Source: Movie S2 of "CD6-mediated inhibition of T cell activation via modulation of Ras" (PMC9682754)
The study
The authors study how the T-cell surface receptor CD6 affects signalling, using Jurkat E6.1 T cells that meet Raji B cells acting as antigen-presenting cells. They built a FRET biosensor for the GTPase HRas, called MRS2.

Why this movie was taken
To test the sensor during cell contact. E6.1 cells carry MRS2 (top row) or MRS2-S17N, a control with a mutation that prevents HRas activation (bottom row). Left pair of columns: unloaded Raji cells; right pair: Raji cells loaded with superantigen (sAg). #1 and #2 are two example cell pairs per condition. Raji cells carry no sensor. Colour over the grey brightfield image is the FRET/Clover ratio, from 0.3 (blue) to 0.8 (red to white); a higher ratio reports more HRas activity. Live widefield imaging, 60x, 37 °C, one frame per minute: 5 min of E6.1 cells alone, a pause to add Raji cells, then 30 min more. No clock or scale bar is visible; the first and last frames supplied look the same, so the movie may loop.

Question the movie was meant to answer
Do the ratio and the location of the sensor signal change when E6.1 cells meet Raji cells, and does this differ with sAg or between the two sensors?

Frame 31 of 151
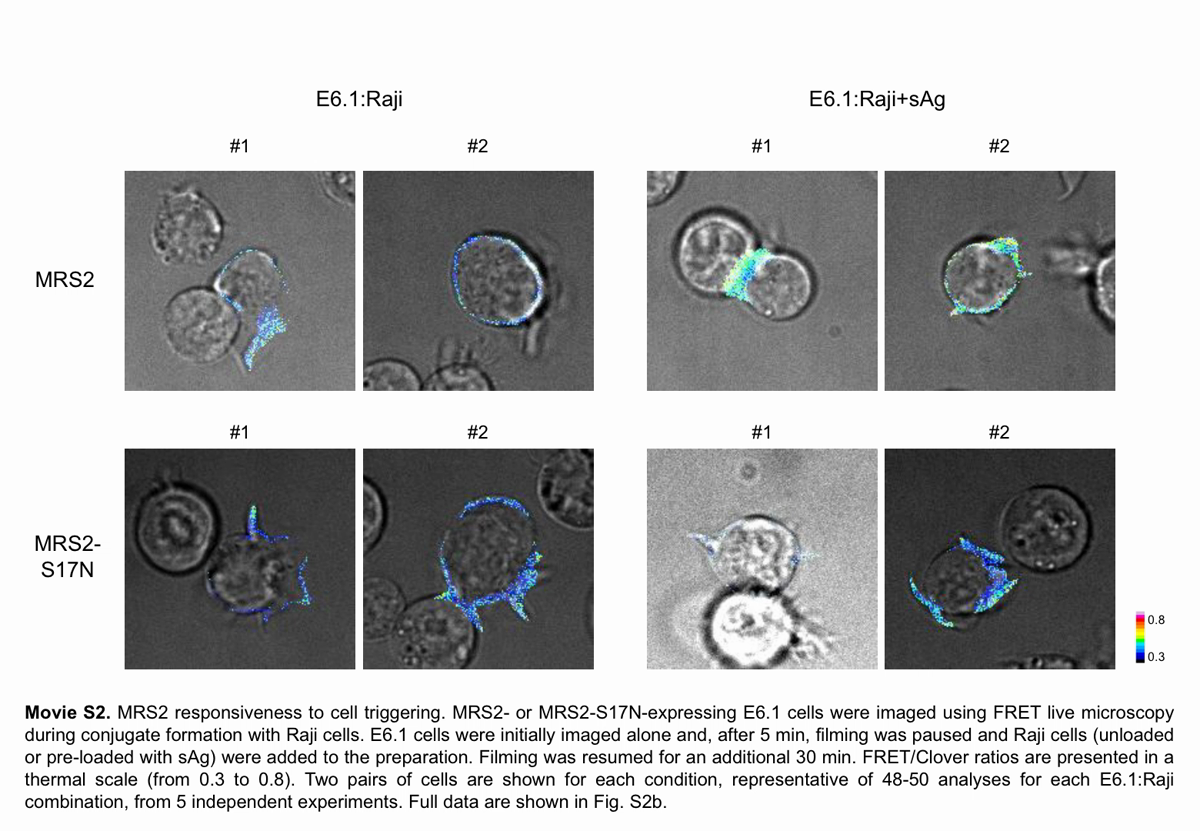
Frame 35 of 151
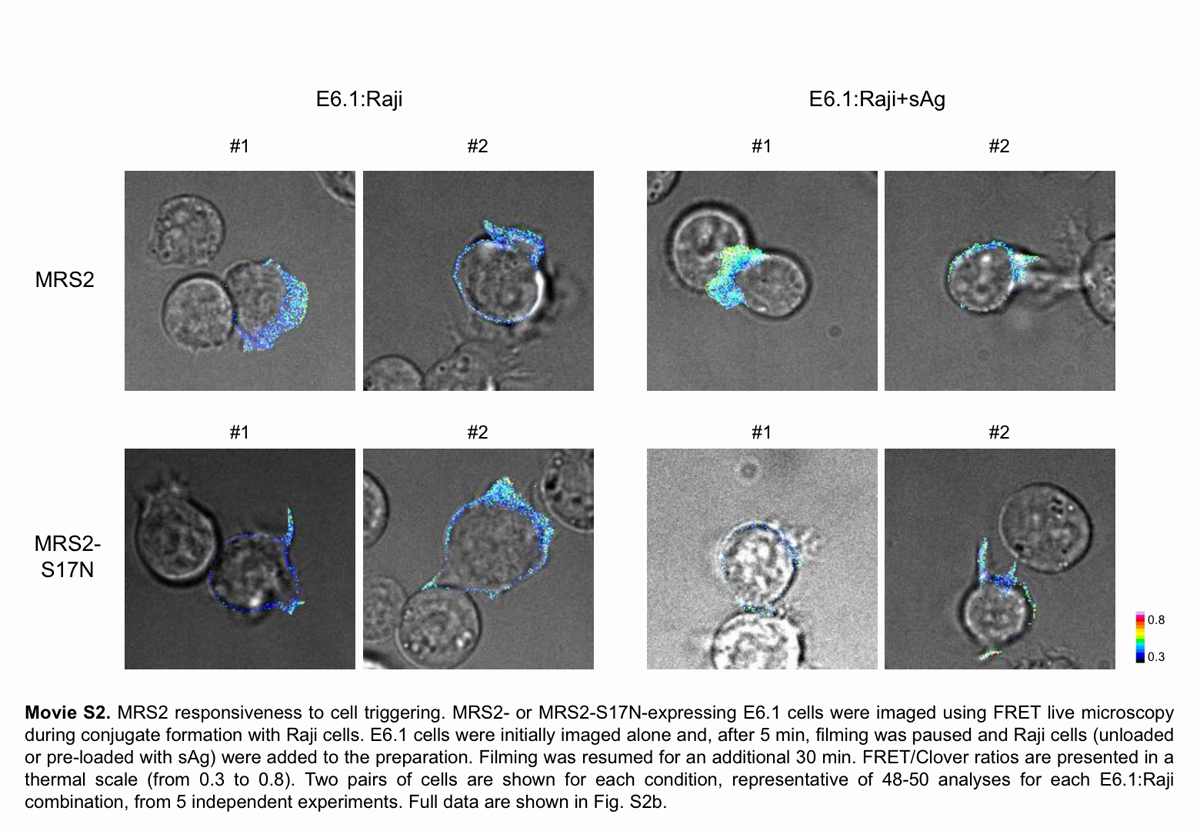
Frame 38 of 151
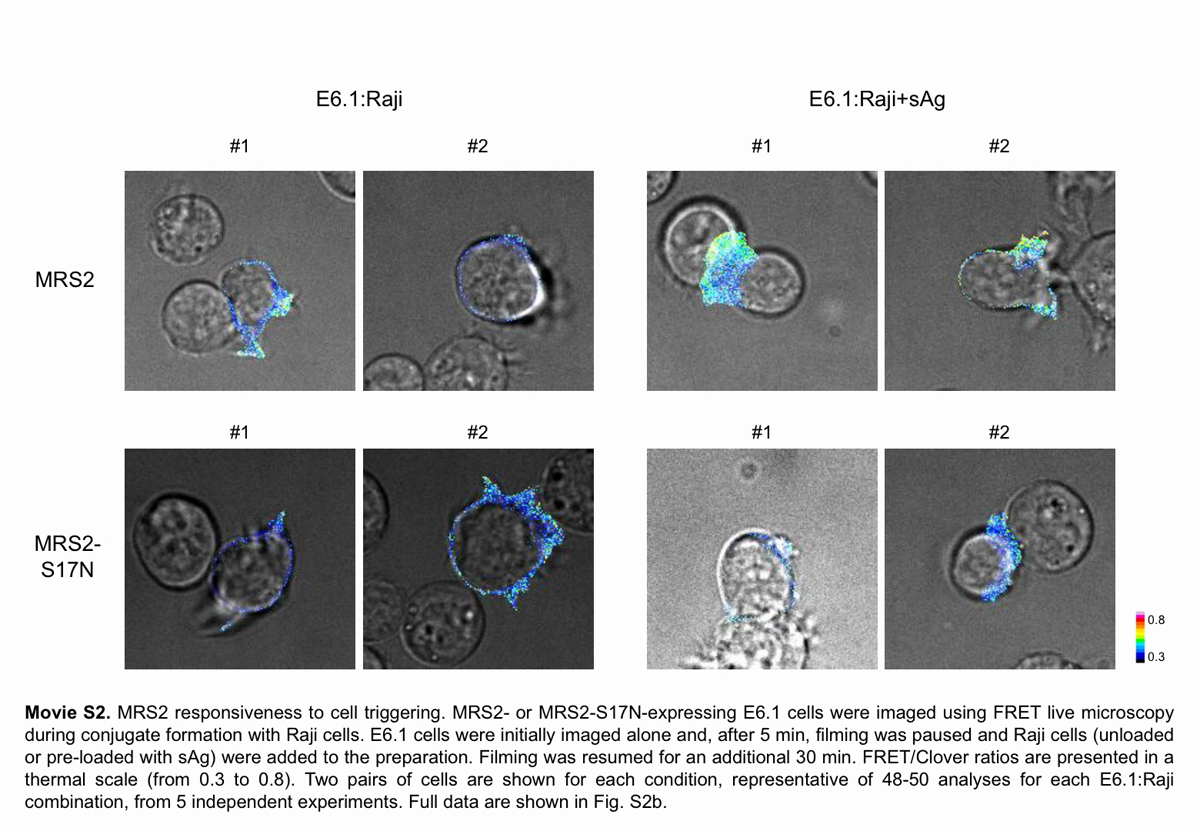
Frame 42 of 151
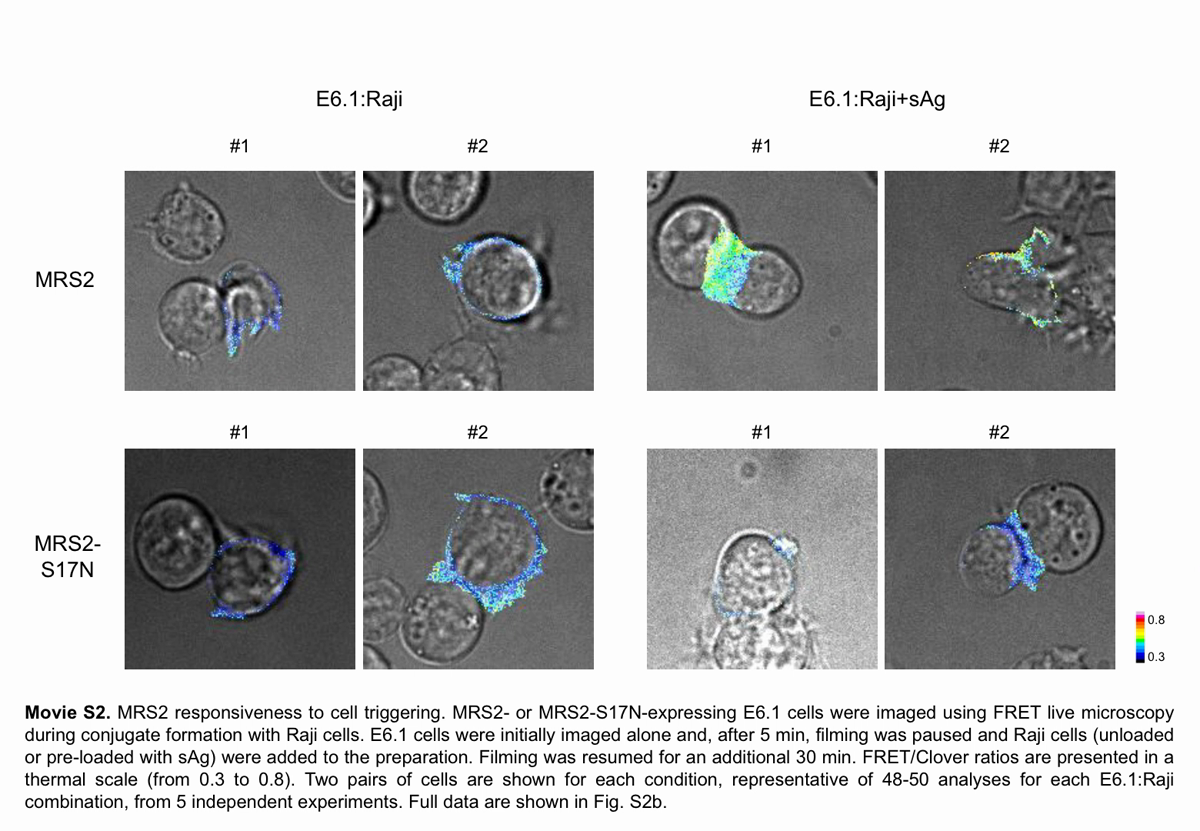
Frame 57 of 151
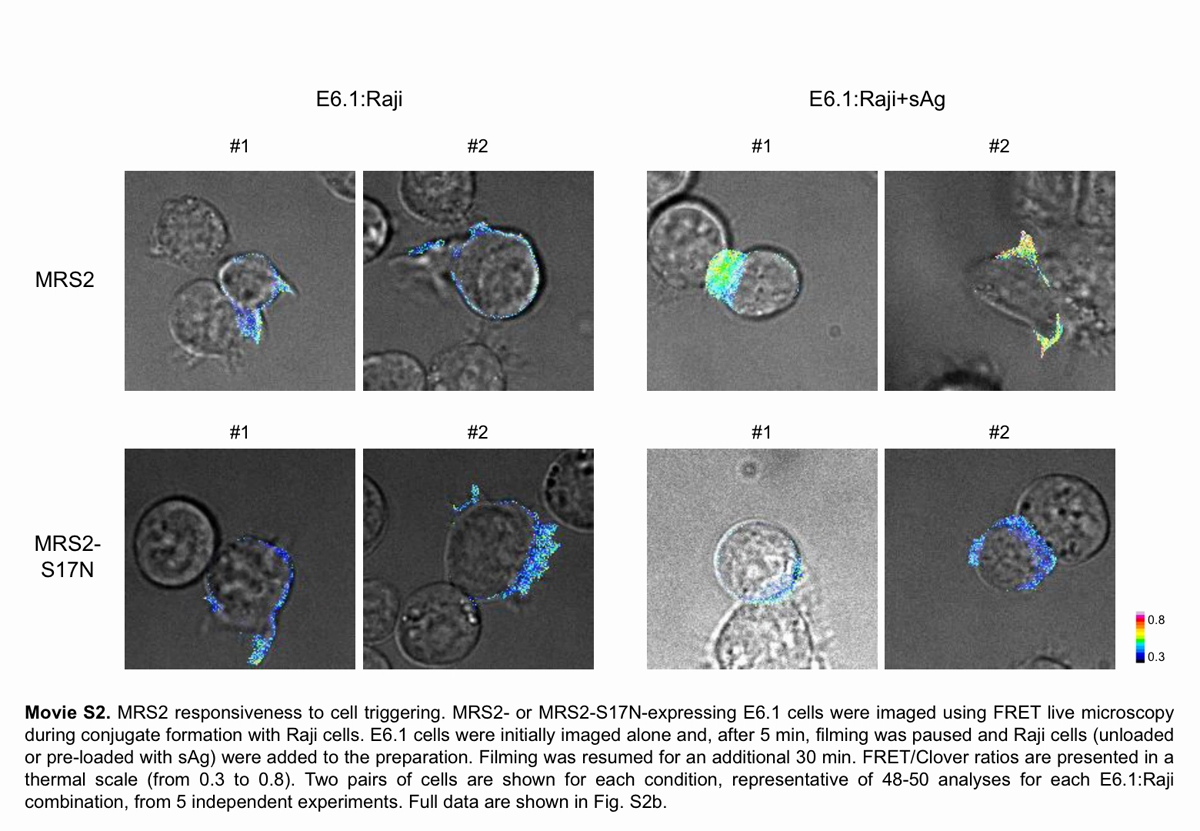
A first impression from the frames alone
Without superantigen, T cells seem to ruffle away from the attached Raji cell rather than at random. Seen: S17N #1 stays beside one Raji cell from about frame 35 to 134, yet its sensor-rich ruffles and spikes lie almost always on the far side (frames 47, 57, 99, 110, 122, 133), with little signal at the contact. MRS2 #1 builds its fan, crescent and many processes away from its partner (frames 31-38, 61). MRS2 #2 often ruffles opposite its lower neighbour (frames 42-51, 110, 133). The notes call this undirected probing, but a persistent bias away from contact would be a real polarity, opposite to the sAg cells. Inference: adhesion without receptor triggering may locally suppress protrusion, as in contact inhibition of locomotion, and superantigen would then reverse the direction of polarity. Exceptions exist: S17N #2 folds toward a Raji cell at frames 42 and 133, and MRS2 #1 wedges between its neighbours near frame 71.

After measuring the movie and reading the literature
T cell's one-sided ruffling began before contact
One T cell does ruffle mostly on the side away from an untreated Raji cell, but it was already doing so before that cell arrived, and none of the four filmed cells gives good evidence that contact pushes ruffling away.

The first reader proposed that T cells touching unloaded Raji cells ruffle away from them because adhesion without antigen suppresses protrusion. The decisive tests, a neutral membrane dye, adhesion blockade and the 48-50 unshown pairs, cannot be run here. What follows rests on four cells chosen by the authors.

The description is right for one of them. In S17N #1 the sensor centroid lies more than 90° from the Raji direction in 27 of 28 contact frames, and 10% of signal is within 60° of it. Two others, S17N #2 and MRS2 #2, lean weakly away; MRS2 #1 does not (cosine -0.03). The measurement can find the opposite: 2 of 2 measured superantigen pairs in this movie, and 8 of 8 in Movie S3, have most signal on the contact side.

The causal reading is not supported. Strictly before Raji cells were added, S17N #1 and S17N #2 already leaned that way (cosines -0.37 and -0.31), and contact left them at -0.37 and -0.17. S17N #2's protrusions became less away-facing at contact (p 0.03). In none of four cells did the bias strengthen significantly. MRS2 #2 is the best case for the claim: overall -0.08 to -0.29, protrusions -0.10 to -0.41, p 0.19 and 0.11. But the same shift is present while a gap still separates the cells.

Occupied space matters too. Even signal over the free 240° gives a cosine of -0.41 unaided. The far half of that arc is only slightly favoured in S17N #1 (0.57, CI 0.53-0.62) and not consistently elsewhere (0.44-0.56).

I tested two alternative stories and neither held. Raji cells did not demonstrably settle on the quiet side: 2 of 4, compatible with chance (p 0.17-0.41). Contact did not demonstrably steady the axis: p 0.23 against Movie S1 cells. One of four S1 cells is strongly one-sided without any attached partner, so such asymmetry needs no Raji cell.

Seen, then: one clear and two weak away-facing cells, two of these three biased before Raji addition. Inferred: pre-existing asymmetry, chance placement and occupied space. Untested: any mechanism. The paper already states that unloaded contacts show no clear accumulation; Figs 3, 4 and S2 plot no direction. Contacts at the T-cell rear are known in HIV-Gag-expressing cells (PMC2965768), but our cells do not establish that here. Nothing new is established.

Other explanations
1. Contact locally suppresses protrusion (contact inhibition of locomotion), about 8%. For: near share 0.10 in S17N #1; MRS2 #2 cos -0.08 to -0.29 (protrusions -0.10 to -0.41). Against: 2 of 4 biases precede Raji addition; 0 of 4 strengthen significantly; MRS2 #2's shift is the same before visible touching (-0.28) as during (-0.29); S17N #2's protrusions become less away-facing (p 0.03); MRS2 #1 is unbiased. Small samples cannot exclude it.

2. Occupied space alone, with random ruffling on the free surface, about 12%. For: expected cos -0.41; 3 of 4 free-arc CIs include or nearly touch 0.50. Against: cannot explain the pre-addition bias in S17N #1 and #2; S17N #1's free-arc CI excludes 0.50. MRS2 #1's protrusions are even fewer at the far pole (0.29, CI 0.19-0.39), so the free surface is not used evenly.

3. T cell's rear preferentially holds the Raji cell, about 5%. For: uropod contacts are known (PMC2965768). Against: 2 of 4 landings, compatible with chance; no marker.

4. Overlay threshold or focus hides contact-side signal, about 5% as main cause. For: uncoloured brightfield ruffles. Against: strong contact-side signal in 2 of 2 measured sAg pairs here and 8 of 8 in S3; the authors' own mask cannot be undone.

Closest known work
PMC9682754 (source, opened): reports no clear accumulation at unloaded contacts in the same cells. Differs: direction of ruffles not measured.

PMC2965768 (passages opened): nearest opened paper on polarity. Most new contacts of Gag-expressing T cells with other T cells form at the uropod, and the authors say uropods contact other cells frequently regardless of Env. Same: partner cell at the rear. Differs: HIV-Gag-expressing primary T cells, uropod markers, T-T contacts. It is only a lead here, because our 4 cells do not show preferential rear landing.

PMC11127300 (passages opened): Jurkat/Raji adhesion with and without antigen; no ruffle direction in the passages read.

PMC3890291 (abstract only): lamellipodial protrusion at the T-B contact site. PMC4398973 (abstract only): hemocyte contact inhibition of locomotion with repulsion; that response was not shown here.

Left as new: nothing established.

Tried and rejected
Contact-induced reversal: not seen in S17N #1 or #2, which were biased before Raji addition. Generality: 1 of 4 cells clear. MRS2 #2's shift as a touch response: same size before and after visible touching. Raji cells landing preferentially on the quiet side: 2 of 4, p 0.17-0.41. Axis stabilised by contact: p 0.23. Overlay threshold and centre error as causes: no change in sign. A check failed on an import.

Corrections to my first draft: the novelty label and the rear-attachment reading were too strong. 'Lone' S1 cells are not all isolated; panel 0 has a close neighbour. MRS2 #2's protrusion-only shift and S17N #2's weakening had been left out.

